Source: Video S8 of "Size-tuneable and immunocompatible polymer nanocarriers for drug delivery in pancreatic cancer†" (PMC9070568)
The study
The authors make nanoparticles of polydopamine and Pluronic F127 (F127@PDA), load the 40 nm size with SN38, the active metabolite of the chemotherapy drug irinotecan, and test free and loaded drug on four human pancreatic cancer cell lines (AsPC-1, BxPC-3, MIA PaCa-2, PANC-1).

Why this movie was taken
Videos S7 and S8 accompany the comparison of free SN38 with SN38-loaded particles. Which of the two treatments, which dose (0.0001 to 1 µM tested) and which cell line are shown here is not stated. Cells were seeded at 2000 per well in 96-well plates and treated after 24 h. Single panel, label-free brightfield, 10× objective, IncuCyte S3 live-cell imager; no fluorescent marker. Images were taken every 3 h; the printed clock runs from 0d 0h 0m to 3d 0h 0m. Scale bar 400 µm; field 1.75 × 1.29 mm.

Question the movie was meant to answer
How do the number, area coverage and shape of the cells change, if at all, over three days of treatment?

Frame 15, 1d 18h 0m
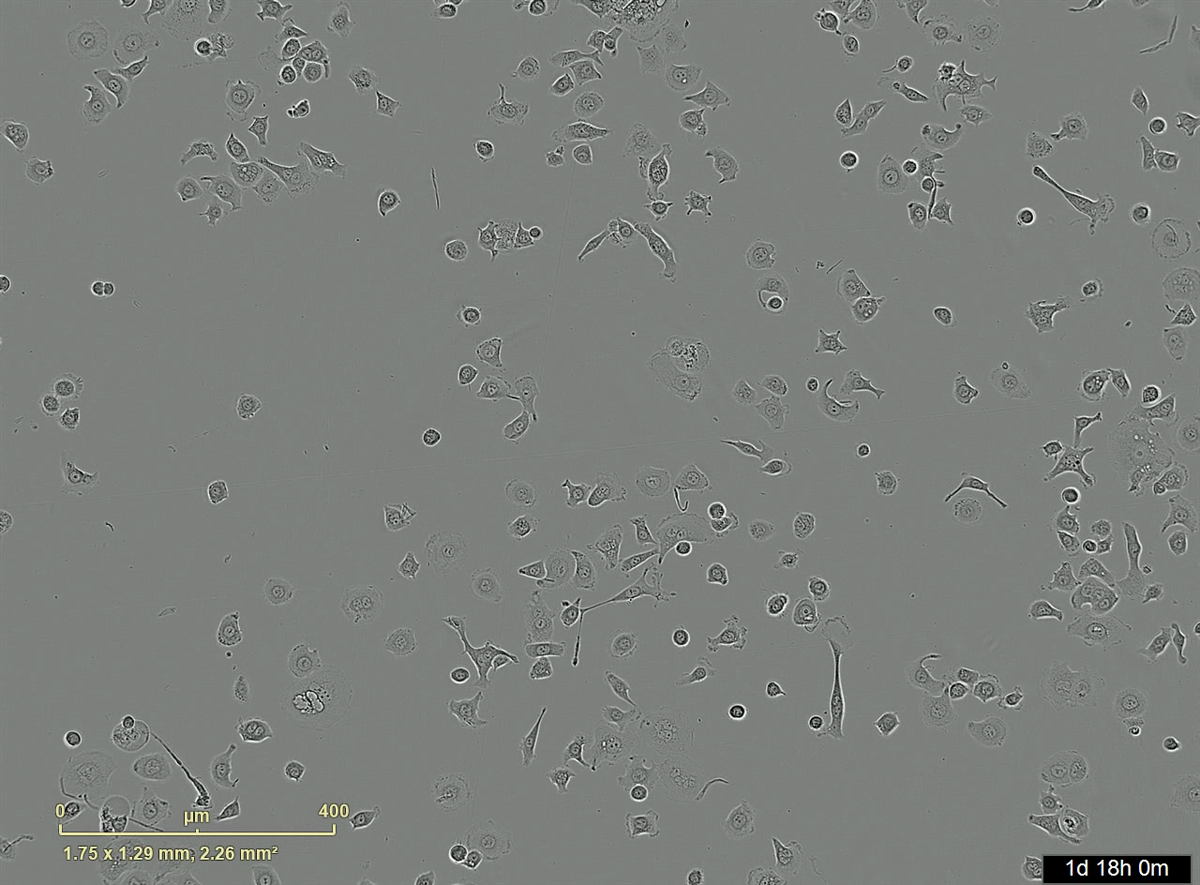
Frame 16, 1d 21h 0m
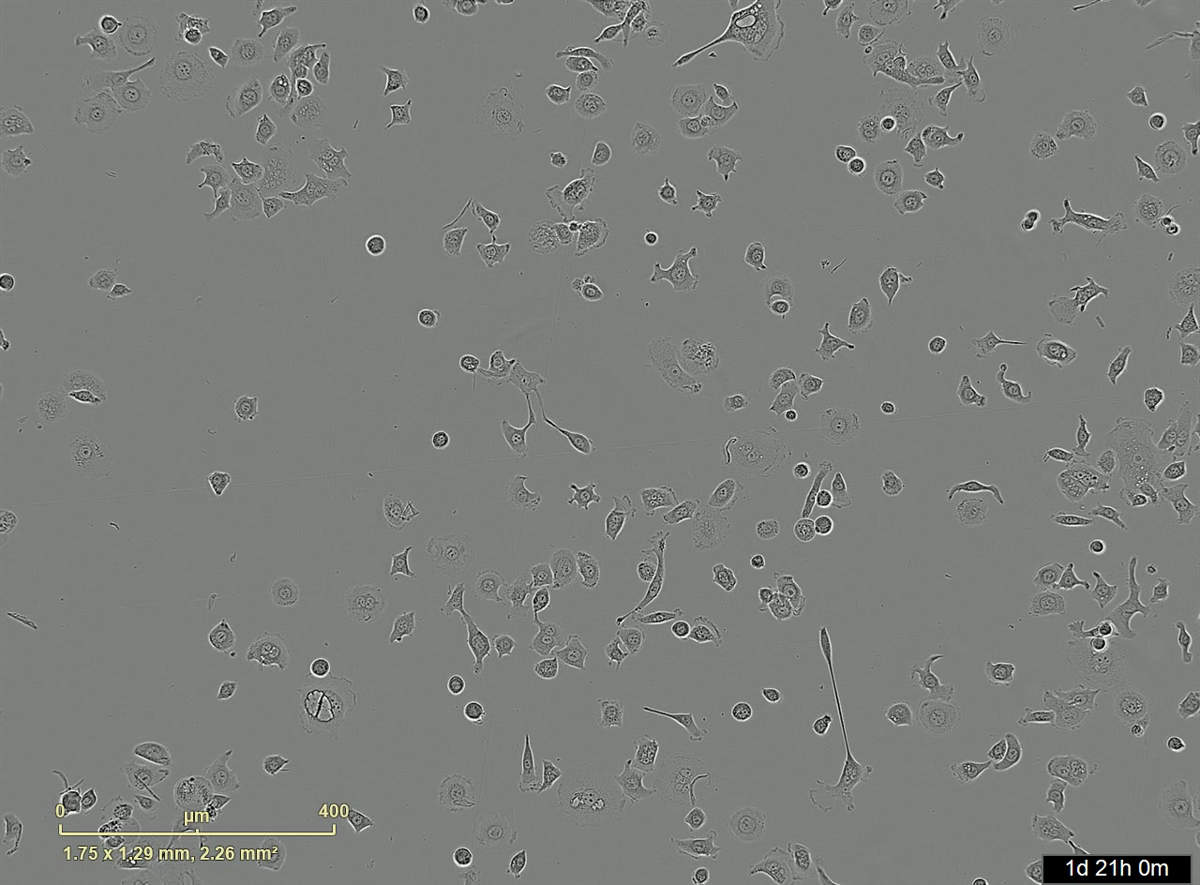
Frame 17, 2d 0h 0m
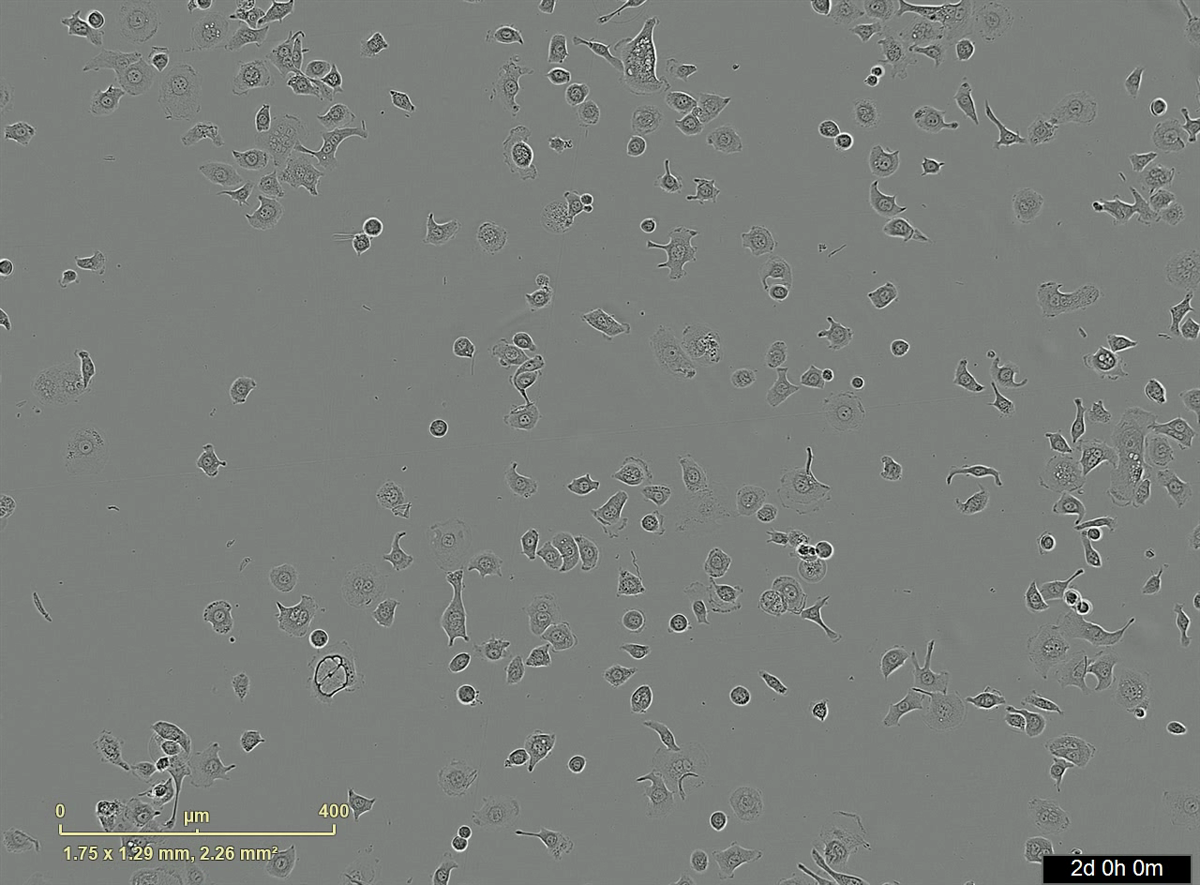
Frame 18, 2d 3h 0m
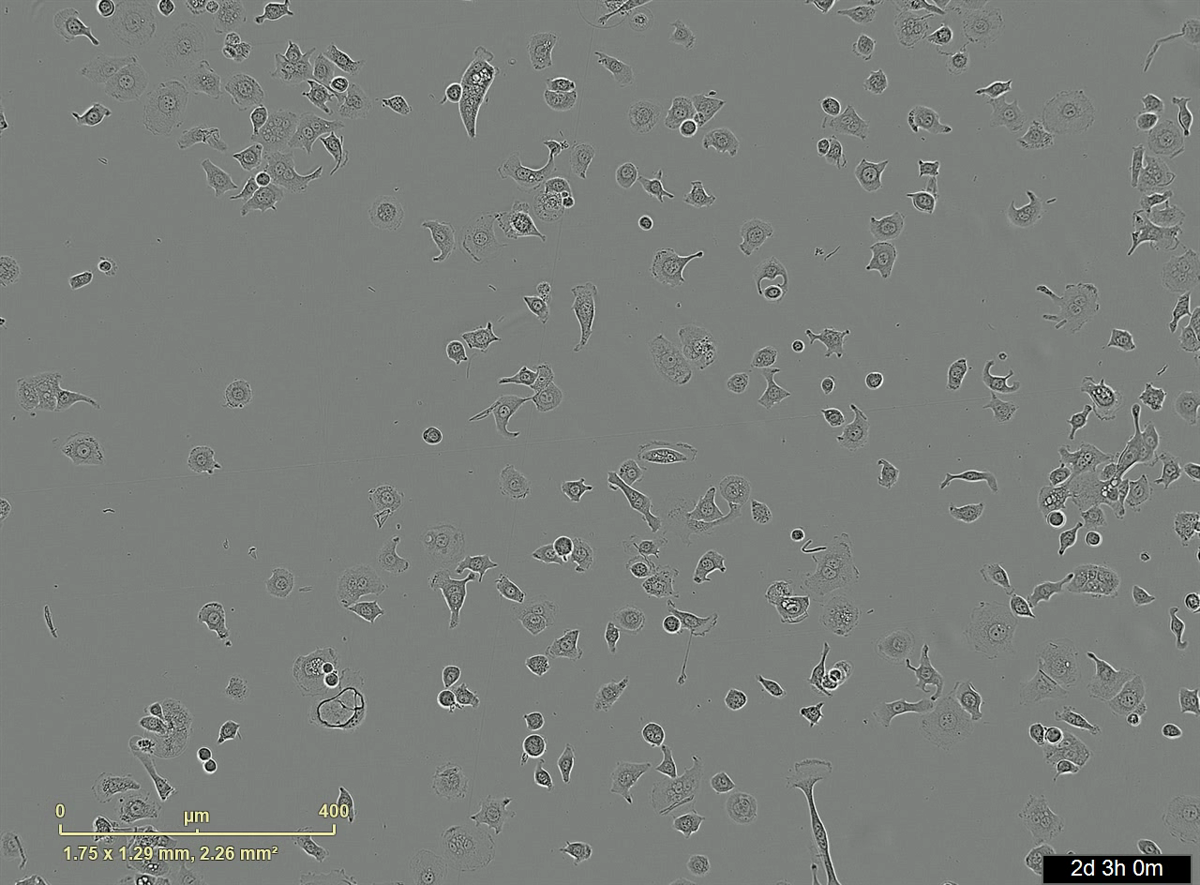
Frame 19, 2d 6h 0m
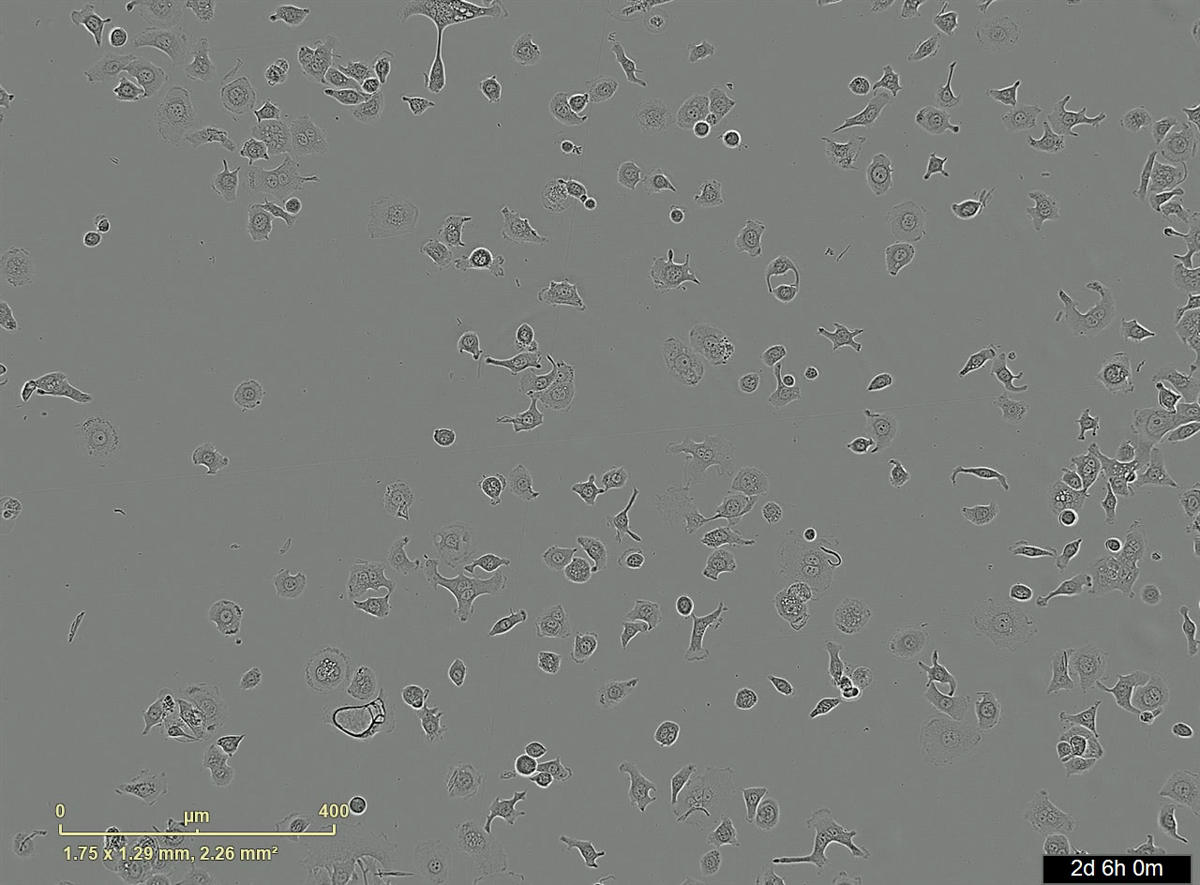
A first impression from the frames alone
One cell stays attached for over a day around a single cavity that fills most of its body. Seen: a vacuole cluster at 1d 18h becomes a partitioned cavity, then a smooth, nearly circular one about 70 µm across, with the nucleus pushed to its rim. The cell moves about 50 µm, keeps its skirt and is still present at 3d. A cell at 0 h (frames 1 to 2) already held a cavity about 65 µm across, so the phenotype can arise without long drug exposure. A compact cell lay against the broad round cell in this area at 1d 15h, just before vacuoles appeared. Inference: candidates are a macropinocytic or endosomal vacuole that failed to recycle, an emptied entotic vacuole (cell-in-cell) or a fluid-filled secretory lumen. The cell identity before 1d 18h is not certain.

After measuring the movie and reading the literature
Small vacuoles merge into one cell-filling cavity
In a field of pancreatic cancer cells, probably drug-treated, one large flat cell formed small bubbles beside its nucleus that enlarged and merged over about a day into one cavity filling most of the cell, which then lost its flat skirt and rounded up but stayed in place.

The limits come first. This is one completely followed cell, in brightfield, without a dye, z-stack, viability marker or matched untreated movie. What the vacuole is made from, whether the cell survives, and whether the drug matters are untested.

What is seen is clear. A broad flat cell with an enlarged nucleus is recognisable from about 18 h. At 1d 12h a few bright vacuoles appear on both sides of the nucleus. They become a cluster, then lobes, then a chamber divided by straight walls. The walls vanish one after another, leaving one smooth chamber at 2d 15h. The traced diameter rises from 34 to about 62 um in 21 h, with one dip.

The simplest account is merging of the cell's own vacuoles, perhaps macropinocytic. Cell-in-cell engulfment is less likely: no inner cell is ever seen and the cavity starts as several small vacuoles. It is not excluded, because other cells touched this one at 1d 0h-1d 3h and again at 1d 15h, and images are 3 h apart. A secretory lumen cannot be separated. An open hole is disfavoured by the partitions; the interior-texture measure is weak support.

The original note needs correction. The skirt is lost between 2d 9h and 2d 15h, and the object ends as a haloed sphere of uncertain viability. Much of its late travel is stage shift. The last frame is a duplicate.

Of three vacuolated cells followed in the two similar-looking movies, one merged fully, one in Video S7 gained a single dominant chamber, and one neighbour stayed multivacuolated for 21 h. A cavity of about 50 um already exists at the start of the movie, so days of drug are not required. S1 and S2 lack it in the frames viewed but look like another line and are no control.

The source paper uses these videos for growth; keyword searches and Figs 3, 7, S11, S17 and S18 show no account of vacuoles. The nearest known result is an eLife study of giant unilocular vacuoles formed by merging, with PANC-1 among the forming lines, in suspended cells with disrupted actin and not in adherent ones. Vacuole enlargement and fusion in drug-treated cancer cells and macropinocytic vacuoles in senescent cells are also known. What is left as new is the start in one spread cell and loss of its skirt as the cavity completes: a new case of a known kind.

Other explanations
(a) Emptied entotic or engulfment vacuole, about 10%. For: other cells touch the broad cell at frames 9-10, before any vacuole, and at frame 14; 3 h sampling could miss an entry; senescent MCF7 leave empty-looking vacuoles after engulfing. Against: no inner cell at any frame; frames 11-12 show a thin, transparent cell with no body inside; the cavity starts as several small vacuoles at frame 13; a compact cell lies outside at frame 15, after the frame-14 contact.
(b) Secretory / intracytoplasmic lumen, about 12%. The smooth wall and displaced nucleus fit equally; cannot be separated without markers.
(c) Cytoplasmic ring open to the medium, about 6%. Against: internal partitions, later a haloed sphere, interior SD 12-14 versus about 1 in background at frames 19-22. That SD test is weak: display filtering and compression beside a strong edge can add texture, and no known hole was measured as control.
(d) Bubble or debris on the cell, about 2%. Against: gradual growth from small vacuoles and deformation with the cell.
(e) Terminal swelling for frames 22-25: compatible with the main account, about 50% as fate.
(f) Caused by SN38: cannot tell. DNA-damaging drugs can give vacuoles over days, but there is no matched control here and a cavity existed at clock 0.

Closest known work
Nearest: PMC11542918 (opened passages). Same: nascent vacuoles enlarge and merge into one giant vacuole; PANC-1 named as a forming line. Differs: suspended cells with actin disruption; adherent cells did not form it; it broke up on re-adhesion. Left as new here: onset in one spread cell without an actin drug (as far as the methods say), with the skirt lost as the cavity completes.
PMC10669708 (opened passages): doxorubicin-senescent MCF7; empty-looking vacuole lasting 12-15 h after engulfing a neighbour. Same end picture, different origin.
PMC6347595 (opened passages): silmitasertib in colorectal cells, small vacuoles giving way to fewer, larger ones of about 5-6 um; attached culture, so vacuole fusion in attached cancer cells is already known.
PMC7948989 (opened passages): etoposide/bleomycin senescence vacuoles of macropinocytic origin in U2OS, multiple.
PMC9368617 (opened passages): irinotecan-treated MCF-7 giant cells; no giant vacuole in the passages returned.
Not opened, abstracts/openings only: PMC3118192 and PMC4329815 (methuosis), PMC7452867 and PMC12524069 (entosis in PDAC tissue and BxPC-3).

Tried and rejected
An automatic closed-contour detector was tried twice. It caught the cavity in only 2-3 main frames and missed visible cases, so its blanks elsewhere are not evidence; absence in S1/S2 rests on sampled frames by eye. Whole-frame phase correlation was too weak for drift (peaks 0.005-0.02) and was replaced by tile matching. The first registration script failed. Frame-25 outer-halo fit discarded. My earlier argument that vacuoles preceded all cell contact was wrong: contacts exist at frames 9-10, so entosis is less likely but not excluded. No frequency of vacuolated cells was computed.

